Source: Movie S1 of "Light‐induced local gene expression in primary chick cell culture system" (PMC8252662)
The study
The authors put the light-dependent LightOn system into primary cultures of mesenchymal cells from chick embryo hindlimb buds (stage 26–27) and test how target gene expression depends on the light irradiation conditions.

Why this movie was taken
It compares a region scanned with a 405 nm laser with an unirradiated one. Cells were co-transfected with a plasmid for GAVPO, a light-sensitive transcription factor, and a UAS reporter plasmid (most likely the mCherry-only version). White signal is nuclear-targeted mCherry, the GAVPO-UAS target; the other plasmid markers (iRFP, EGFP) are not shown. Top: unirradiated; bottom: irradiated; the white line is the boundary. The text gives 0.022 W/cm², 8 µs/pixel, every 10 min. Confocal, 20× objective, maximum projection of a stack (40 slices, 2 µm steps). The printed clock runs from 0 to 2160 min, about 10 min per frame. No scale bar; an analysis region was 636.4 × 318.2 µm, probably one half of the frame.

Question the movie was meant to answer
Does mCherry signal change over time in each region, when, and do the two regions differ?

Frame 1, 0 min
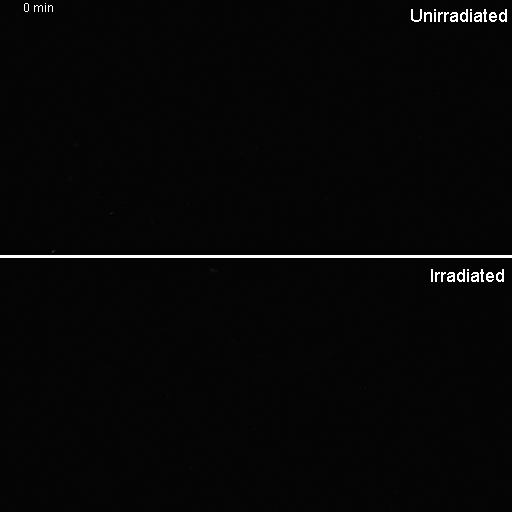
At the start, the limb mesenchyme is essentially silent for the reporter. Both halves are almost black, with a few specks and about five nucleus-sized smudges in each, barely above background, so they could be trace expression, autofluorescence or debris. Cells should fill both halves, but only those that make mCherry would show here.

These cells, skeletal and connective-tissue progenitors from the chick hindlimb bud, carry GAVPO, which joins a Gal4 DNA-binding domain, the light-sensing VVD domain and the p65 activation domain. From other work, GAVPO is mostly monomeric in the dark and binds UAS poorly. Light absorbed by VVD's flavin forms a bond with a cysteine, and the resulting shape change lets GAVPO dimerise, bind UAS and recruit the transcription machinery. In purified VVD that bond decays over about an hour [PMC6054393], so scans every 10 min should keep a pool active. The 405 nm line lies off the flavin's blue peak but is still absorbed.

The experiment asks whether switching stays confined to scanned cells. mCherry must be transcribed, translated, matured and imported into the nucleus, so signal should lag the light, probably by hours. The low, similar baseline gives both regions a comparable start. It does not exclude dark leak, which is high for humanised GAVPO in other cells [PMC10721950], and transfected-cell numbers in each half cannot be checked here.

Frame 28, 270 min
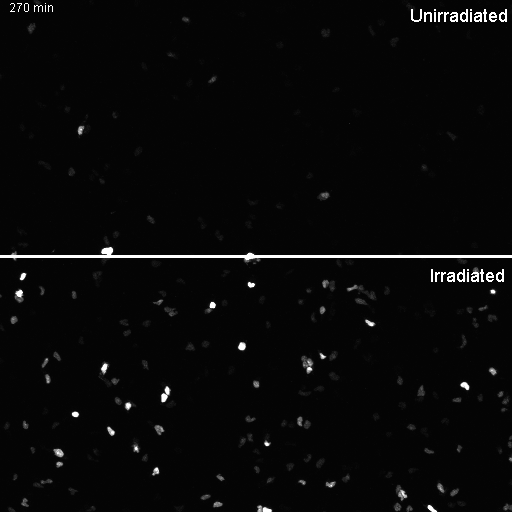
The irradiated mesenchyme has switched on the reporter, but not from a standing start. In the first hour a handful of faint nuclei appear in both halves alike, too soon and too evenly to be a response to the scan, so these cells were probably already leaking or had been activated before the movie. From about 90 to 120 min the irradiated cells pull ahead, many are distinct by 140 min, and by 270 min about a hundred are visible against about fifteen unirradiated ones at the same threshold. This lag fits light-activated GAVPO dimers driving UAS transcription, followed by mCherry translation, maturation and nuclear import. Each 10 min scan probably renews the dimers while stable mCherry accumulates. Nuclei differ widely in brightness, probably because transfected cells carry different plasmid doses; the brightest are saturated, hiding further gain.

Unirradiated cells respond far less, most glowing faintly and a few strongly. Dark leak, scattered light or light used for imaging could explain these. One bright nucleus just over the boundary was first visible on the irradiated side and crossed the line, so it was probably activated by the scan.

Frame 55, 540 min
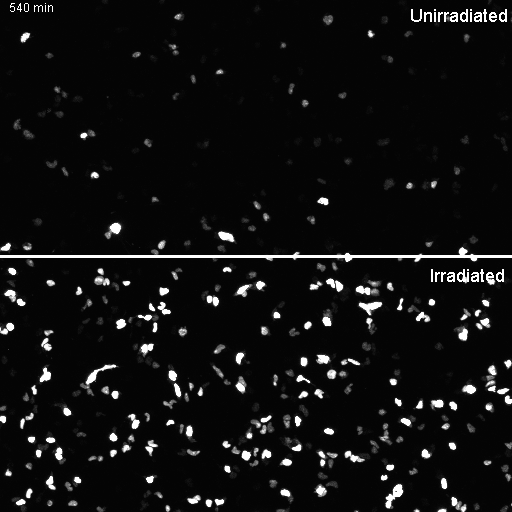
The irradiated mesenchyme keeps building up reporter, with no plateau visible. Nuclei that were faint at 270 min become bright while new ones keep appearing, as expected if repeated scans sustain UAS transcription and stable mCherry accumulates. Late-appearing cells probably carry fewer plasmids or less GAVPO, so they take longer to become detectable. Many nuclei are now saturated, so the true rise is understated. In one spindle-shaped cell, the signal outlines an elongated body for hours, probably because mCherry production exceeds nuclear import.

Unirradiated cells are also slowly switching on: dozens of nuclei are now distinct, though far fewer and mostly dimmer. Migration explains some, since a bright cell straddling the boundary at 270 min has crossed fully. But faint nuclei far from the boundary brightened there, favouring dark leak, scattered light or imaging light, which this movie cannot separate. The regional difference is therefore strong but not all-or-none.

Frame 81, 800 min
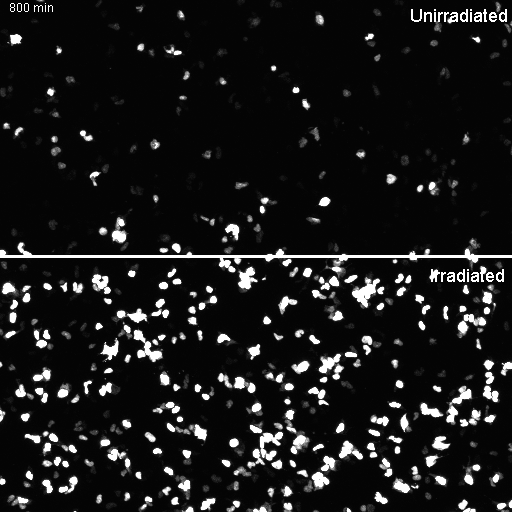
The irradiated mesenchyme is still accumulating mCherry more than 13 h into repeated scanning. Most nuclei that were intermediate at 540 min are now saturated, and faint ones still appear between them, so slower-expressing cells are still crossing the detection threshold. Saturation now hides most change in the bright cells, so a levelling-off of their transcription could not be seen.

Signal increasingly fills whole cells in the strongest expressers, probably because production outpaces nuclear import. It shows that they are motile: the spindle-shaped cell shortens after about 580 min and appears to become the compact, spiky cell seen now. Nuclei also crowd into bright clumps, which could be early condensation, division or simply overlap in the projection.

Unirradiated cells continue their slow rise, including several far from the boundary that go from grey to near-saturated in place. Migration cannot explain these, so background activation persists, but the region remains hours behind. Mixing across the boundary will increasingly blur the comparison there.

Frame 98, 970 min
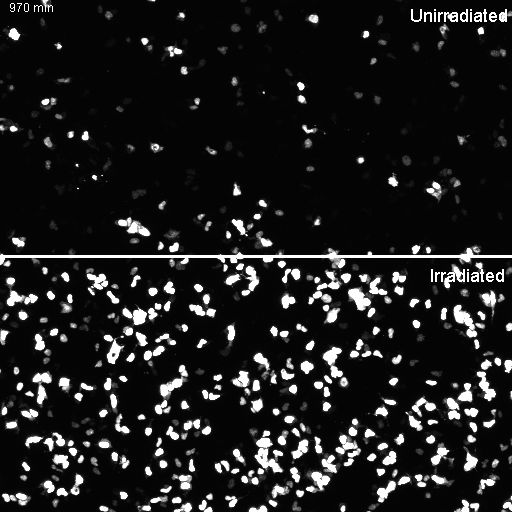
The irradiated mesenchyme stays in its high-expression state: most detectable cells are saturated and only modest numbers of grey nuclei remain, so the visible rise is slowing. This could reflect the display limit as much as steadier transcription.

Cell behaviour now shapes the pattern too. Near the boundary, one dense irradiated clump loosens into separate nuclei, so that grouping was transient contact or overlap, not stable condensation; others persist. One grey cell is large and round at 860 min and a closely set pair by 880 min, probably a division that would share its mCherry between daughters. The spiky cell appears to have elongated again, now with a dark hole, perhaps a vacuole.

In the unirradiated region, one bright curved cell breaks into scattered specks from about 830 min, resembling apoptosis. A single death cannot be tied to light or expression. Background activation continues slowly, with one grey spindle-shaped cell becoming bright well away from the boundary, but the regional difference remains large.

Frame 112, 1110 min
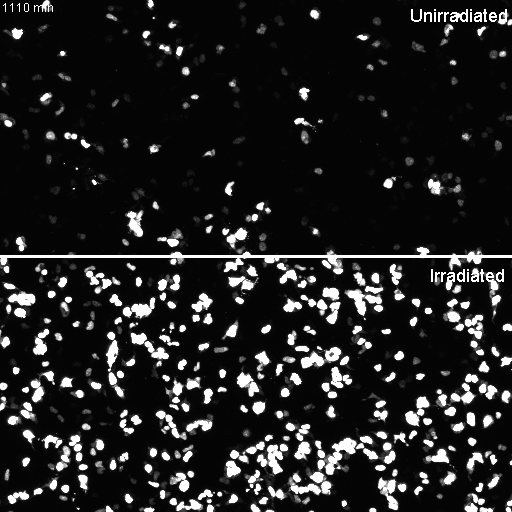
The irradiated mesenchyme is still gaining reporter, though more slowly, as cells move and regroup: the area of saturated signal grows by about a fifth over these 140 min. More cells reach the display limit and strong expressers look larger, so steady bright nuclei say little about transcription. Slow expressers still gain: beside one pear-shaped bright cell, a dim neighbour separates, stretches out and brightens only to grey, as expected for low plasmid dose or delayed activation.

Cells crowd more tightly in parts of the irradiated half farthest from the boundary. Adhesion and migration could produce this, but without untransfected cells or a cartilage marker it cannot be called condensation. The spiky cell is now a slim spindle and its dark hole is less clear. Elsewhere in this half, a bright cell breaks into slivers and specks from about 1050 min, resembling apoptosis.

Unirradiated cells keep switching on slowly: grey nuclei that can be followed far from the boundary brighten by about a quarter. One divides: its mCherry spreads through the cell at 1070 min, two bodies part by 1080 min, and daughter nuclei refill by about 1100 min. The specks of the cell that died earlier remain after more than 4 h, suggesting slow clearance.

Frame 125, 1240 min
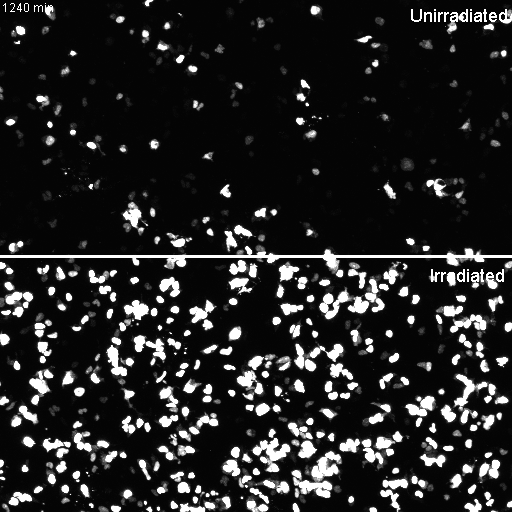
The irradiated mesenchyme keeps adding saturated area, slowly, while its cells rearrange, so output is still high although the display limit hides how much each bright cell gains. Clusters trade members and some grey cells persist between saturated ones, as expected for loose, motile mesenchyme with uneven plasmid doses. Close to the boundary, one bright cell shrinks from about 1200 min into a ragged, speckled remnant, and specks appear elsewhere in this half. This suggests some cell death, but phototoxicity, transfection stress and normal culture loss cannot be separated.

Unirradiated cells also shed debris: one long bright cell becomes a compact body trailing a row of specks, either partial fragmentation or torn-off processes. Another cell's grey signal spreads into a larger, dimmer patch between 1150 and 1170 min and rounds into a disc by about 1230 min. Nuclear-envelope breakdown would release mCherry in this way, but no daughters have formed after 70 min, whereas the division seen at 1070 min took about 10 min to part. Arrest in mitosis or a swollen, spread cell therefore fits better than ordinary mitosis. Background activation continues, with grey nuclei brightening by roughly a quarter to a third, but the regional contrast persists.

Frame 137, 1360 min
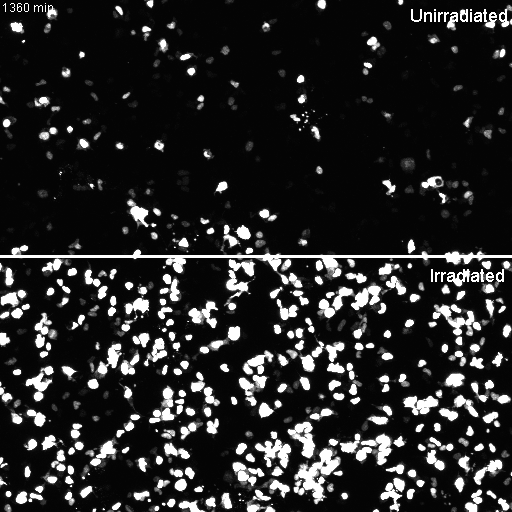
The irradiated mesenchyme remains in its high-output state, its saturated area still creeping up, while its cells keep trading neighbours. An arc of nuclei around a dark space loosens and shifts over these two hours, so such groupings still look like passing contacts. Some nuclei stay grey after more than 22 h of scanning, probably limited by plasmid dose rather than by time in the light.

Unirradiated cells still gain reporter, more slowly: followed grey nuclei brighten by about a fifth. Turnover is also clear. The compact body that trailed specks breaks up further into a scattered cluster, which favours apoptotic fragmentation over torn-off processes. A second bright cell near the boundary shrinks as specks spread around it. Remnants of the cell that broke up around 830 min are now finer and more dispersed, suggesting slow clearance.

The large dim disc has persisted for about 3 h without visible daughters, so a swollen, spread or mitotically arrested cell fits better than a normal division. The regional contrast holds.

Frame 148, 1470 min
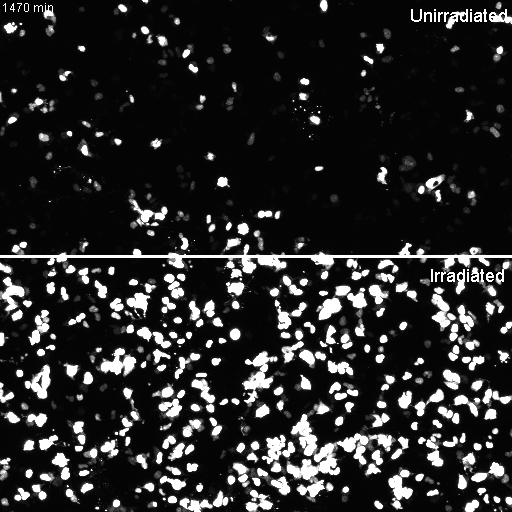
The irradiated mesenchyme still holds high reporter levels, so the visible biology is mostly cell movement. A tight row of bright cells opens into separate bodies, while nearer the boundary neighbouring cells draw together from about 1400 min into one elongated mass, probably contact or overlap in the projection. One large bright body develops a dark cleft by about 1430 min and looks split by 1470 min; late division or two overlapping cells parting would both fit.

Unirradiated cells show more breakdown than reporter gain, followed grey nuclei brightening by only about a tenth. A large bright cell near the boundary turns ragged from about 1420 min and gives way to several bodies, either fragmentation or a cluster coming apart. Beside the grey daughters of the cell that divided near 1080 min, another grey cell stretches out at 1380 to 1390 min and breaks into small scattered bodies by about 1470 min, while the daughters stay intact. This suggests that loss is not confined to the strongest expressers. Two bright bodies that had been overlapping since before 1360 min part beside a third, forming a row of three by contact loss rather than division.

The dim disc now persists for about 5 h without daughters. The regional contrast holds.

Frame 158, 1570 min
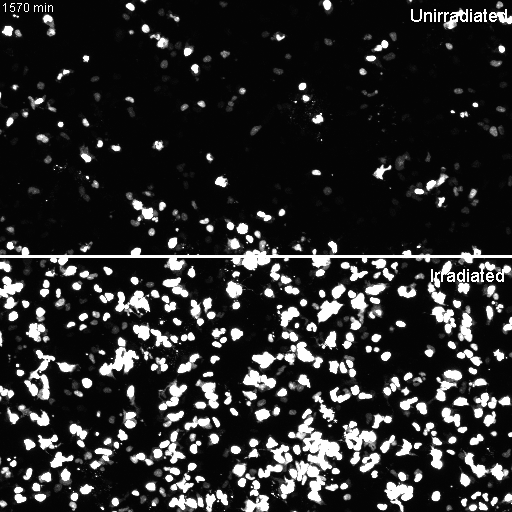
The irradiated mesenchyme stays at its high reporter level, and one grey cell divides there. Its mCherry spreads through a long body by 1480 min, draws into a lens at 1490 min and resolves into two adjacent round bodies by 1500 min, as expected if envelope breakdown releases the protein and both daughters inherit it. Some proliferation therefore continues under repeated scanning, diluting mCherry in dividing cells. Elsewhere, one bright body becomes ragged and speckled by 1570 min, probably dying.

In the unirradiated region, the dim disc loses its round outline and becomes smaller and irregular without visible daughters. Beside that rapid division, ordinary mitosis looks still less likely for it. A ragged bright cell far from the boundary gives way to several small bodies by about 1550 min, probably fragmentation, while older debris fades. The ragged group near the boundary draws back into a compact mass by about 1520 min, so shifting contact between neighbours now fits it better than death. Another bright cell extends blunt processes, so strong expressers remain motile here too. Followed grey nuclei still brighten, by about a tenth, so background activation is slowing but not finished, and the regional contrast holds.

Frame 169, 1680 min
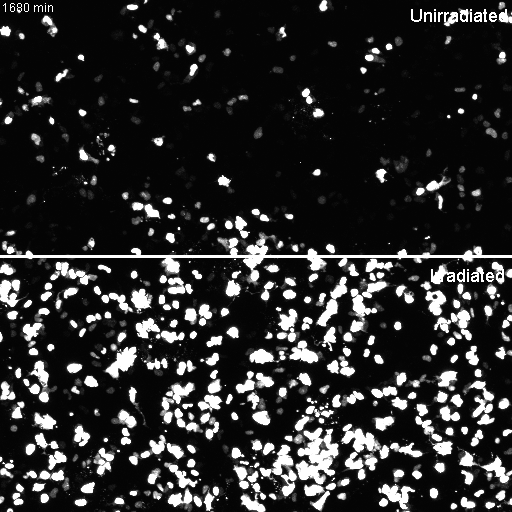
The irradiated mesenchyme still holds saturated reporter levels, and the clearest event is a cell death. Above the densest crowd of cells, a ragged bright body starts to break up by 1590 min, is mostly specks by 1620 min, and is a loose scatter by 1680 min. This stepwise breakup over one to two hours fits apoptosis, with mCherry packaged into fragments. An unirradiated cell does much the same: one of two neighbouring bright nuclei gives way to specks by about 1640 min. Death in both regions argues against 405 nm scanning as the only cause, but rates cannot be compared without counting transfected cells.

Survivors keep reshaping. The unirradiated cell with blunt processes retracts into a compact body while a nearby one shows a forked process. Near the boundary, a bright irradiated cell keeps a hair-thin thread toward a neighbour throughout, perhaps a filopodium-like contact or retraction fibre.

Followed grey unirradiated nuclei gain only about a tenth over these 110 min, so background activation continues at a low rate and the regional contrast holds.

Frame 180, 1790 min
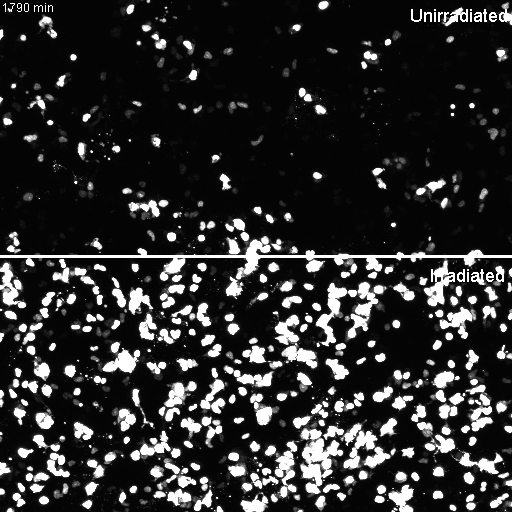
The irradiated mesenchyme remains saturated, so transcription cannot be read from the bright cells, but death and reshaping continue. The bright cell near the boundary that kept a hair-thin thread turns ragged by about 1720 min and stays speckled, with the thread no longer clear by 1790 min. It is probably dying or detaching, which makes a retraction fibre likelier than a stable contact. Fragments from the earlier breakup above the dense crowd thin out within about two hours, through clearance, dispersal or cover by incoming cells. The elongated mass bends and partly separates, supporting several touching cells. A slim cell farther from the boundary keeps its long tail throughout.

Among unirradiated cells, the forked process withdraws and a ragged neighbour stretches into a bent, two-lobed form. Where the dim disc lay, several small grey bodies sit together by 1770 to 1790 min, about 10 h after the cell first spread, suggesting fragmentation or abnormal exit from a long mitotic arrest into several small nuclei. Followed grey nuclei brighten by less than a tenth, within their scatter, so background gain is nearly spent and the regional contrast holds.

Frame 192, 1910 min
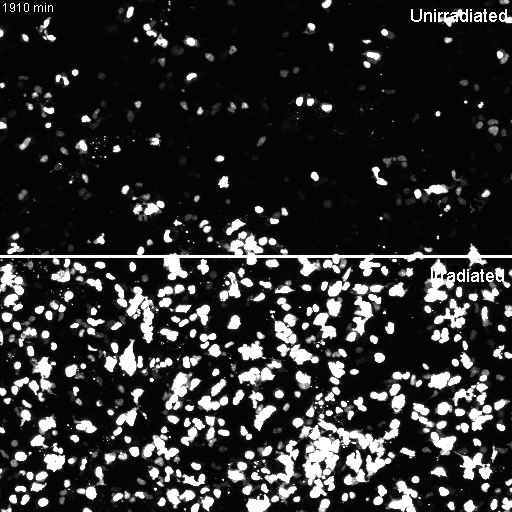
The irradiated mesenchyme stays at its saturated reporter level, with only a slight further spread of saturated area, while its cells break up, polarise and separate. Above the dense crowd, bright bodies give way to many small round pieces and specks between about 1810 and 1890 min, where debris had just thinned. This is probably a second apoptotic breakup, although neighbours moving off older fragments could contribute. A large bright body stretches into an oblique wedge, another grows a pointed process by about 1870 min, and the bent mass loosens into separate bodies, again consistent with temporary contact. The slim, long-tailed cell now has its main bright body lower along its former tail, perhaps because the soma moved along that process.

At the boundary, a bright cell pushes a spiky extension into the unirradiated side, so the division between populations keeps blurring. Deeper in that side, a compact bright cell starts shedding pieces by about 1830 min and is a cluster of fragments by 1880 min. Followed grey nuclei change by about a tenth at most, within their scatter, and the regional contrast holds.

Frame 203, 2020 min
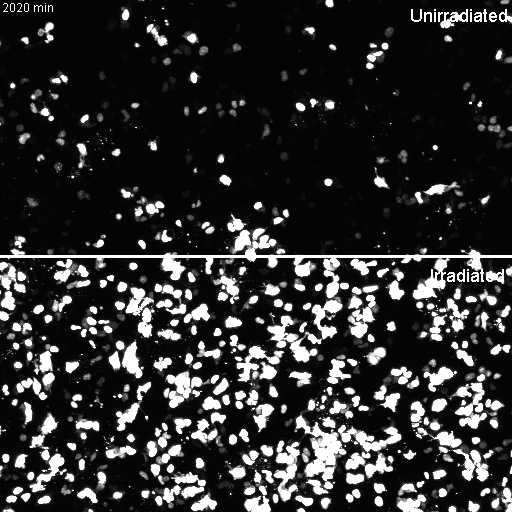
The irradiated mesenchyme keeps its saturated reporter output, so mainly cell behaviour can be followed. An isolated bright cell stays compact until about 2000 min, then by 2020 min becomes a larger, lobed body with greyer areas. The abrupt spread fits mCherry leaving the nucleus, either at mitotic envelope breakdown or during blebbing before death; daughters or fragments would decide. Above the dense crowd, the fragments become finer and sparser by about 1960 min, then bright bodies reappear among them, probably survivors moving in. Between that crowd and its neighbours, cells send out long, thin processes, so motility persists.

Among unirradiated cells, the middle of three bright bodies in a row changes between round and slender but keeps a smooth outline, so it is reshaping rather than breaking up; the specks around the row were left by an earlier death nearby. The bent, two-lobed cell compacts but keeps a thin tail, while a neighbour extends a long process. A bright cluster loosens into separate bodies, and the spiky extension over the boundary partly withdraws. Grey nuclei show no clear general gain, and the regional contrast holds.

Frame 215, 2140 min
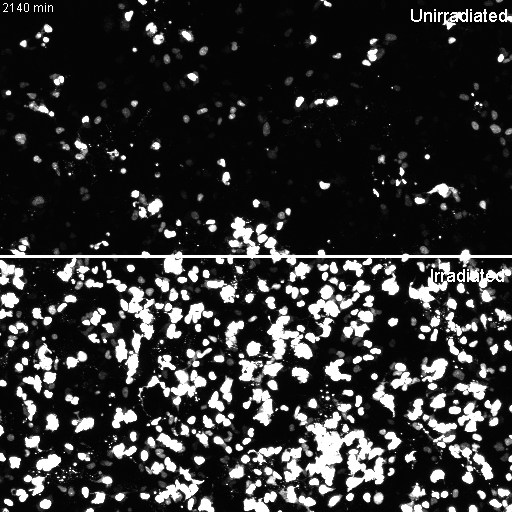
The irradiated mesenchyme ends nearly 36 h of scanning still saturated, while its cells divide, polarise and die. The isolated cell that spread abruptly at 2020 min becomes two smaller adjacent bodies by 2060 min, and the pair persists, so mitosis now fits better than blebbing. Near the dense crowd, another cell draws out a pointed process from about 2080 min. Far from the boundary, a bright clump gives way to specks, probably apoptosis.

Among unirradiated cells, the compact cell with a thin tail stretches sideways into a thin strand by 2080 min and is in pieces by 2100 min, which suggests rapid apoptotic fragmentation. Another bright body becomes ragged and speckled.

Grey unirradiated nuclei show no general gain: followed ones are as bright at the end as at the start of this interval, so their mCherry production and loss now roughly balance. The regional difference, evident since the first hours, therefore survives slow background activation, migration and cell loss, although saturation hides its true size.

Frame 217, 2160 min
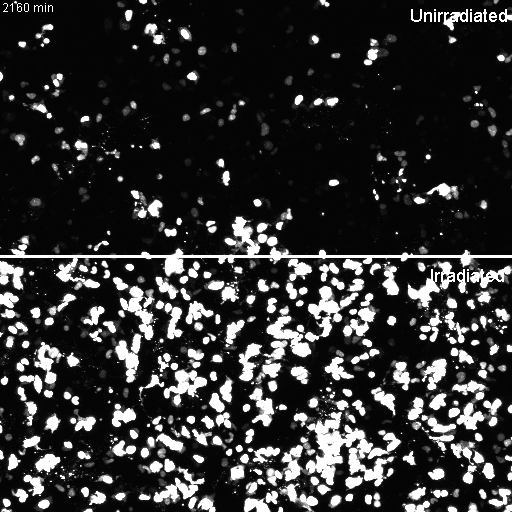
The limb mesenchyme ends the movie with its reporter pattern unchanged: irradiated cells remain saturated, and unirradiated grey nuclei show no general gain. Twenty minutes is short compared with making and maturing mCherry, so only movement is expected to show.

Motility persists in both regions. An isolated bright unirradiated cell shifts by about one body length and becomes more oblong, while its neighbours hardly move, so this is probably active migration. In the irradiated crowd, a rounded cell and the ragged bodies below it draw into one elongated mass by contact or overlap. A thin, beaded process still curves from another cell. Fragments of dead cells remain above the dense crowd, so clearance takes longer than this interval.

Overall, repeated scanning gives much stronger GAVPO–UAS output, pulling ahead of the unirradiated region from about 90 to 120 min, with slower background activation outside that lasts for about 30 h before levelling. The movie cannot show whether transcription reached a plateau in the bright irradiated cells, or whether the response would reverse once scanning stops.

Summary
Chick limb mesenchymal cells carry GAVPO, which from other work dimerises on absorbing light, binds UAS and drives transcription, here of nuclear mCherry. At 0 min both regions are nearly dark, and in the first hour a few faint nuclei appear in both alike. Irradiated cells pull ahead from about 90 to 120 min and many are distinct by 140 min, a delay consistent with transcription, translation, maturation and import. Their number and brightness climb steeply through about 800 min. Most are saturated by 970 min, yet the saturated area still doubles by the end (11% to 21% of the region) at a falling rate, as more cells reach the limit and bright bodies enlarge. Cells differ widely in output, probably through plasmid dose, and the strongest also show mCherry outside the nucleus. Unirradiated cells respond more slowly and weakly; at 800 min they match the mean signal that irradiated cells had near 310 min. Their grey nuclei keep brightening, by about a quarter every two hours until about 1240 min, then by about a tenth, and level off only in the last hours. Throughout, cells migrate, change shape and trade neighbours, and some cross the boundary. A few probable divisions (860–890, 1480–1500 and 2020–2060 min in the irradiated region, 1070–1100 min in the unirradiated one) and repeated fragmentation, probably apoptosis, show continuing turnover in both regions.

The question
MCherry rises in both regions, but in far more cells and more strongly where cells were scanned. The movie answers this clearly in qualitative terms: 0 to 60 min shows similar dark starts, 90–270 min the divergence, and 540–970 min the widening difference, which persists at 2160 min. From 270 min on, mean signal above background is about six- to eightfold higher in the irradiated region, a ratio that saturation increasingly understates. It answers only partly whether irradiated expression reaches a plateau. Without the transfection markers, unequal transfected-cell numbers cannot be excluded, although similar starts and a sharp difference at the boundary favour light. Migration blurs the boundary, and no frames test reversal after scanning stops.

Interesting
First, unirradiated cells far from the boundary switch on, some already within the first hour, and keep gaining for about 30 h before levelling. Dark leak is a strong candidate, since humanised GAVPO is leaky in the dark in other cells [PMC10721950]; scattered 405 nm light or imaging light could add to it. The late levelling may mean that mCherry loss and dilution balance production. The activation is certain; its source and the balance are guesses. Fully dark, imaging-only and UAS-only cultures, with unsaturated tracking, would test them.

Second, mCherry-positive cells fragment in both regions, so the scan is probably not the only cause. Apoptosis is likely, but its trigger is unknown. A live caspase reporter, with death counted per transfected cell against light dose and plasmid load, would separate phototoxicity from transfection stress.

Third, bright cells cluster and part repeatedly, and dense groups persist far from the boundary. Passing contact is likely; early cartilage condensation is possible but weakly supported, since untransfected cells are unseen. Labelling all nuclei and staining for SOX9 and N-cadherin, with tracking, would distinguish these.

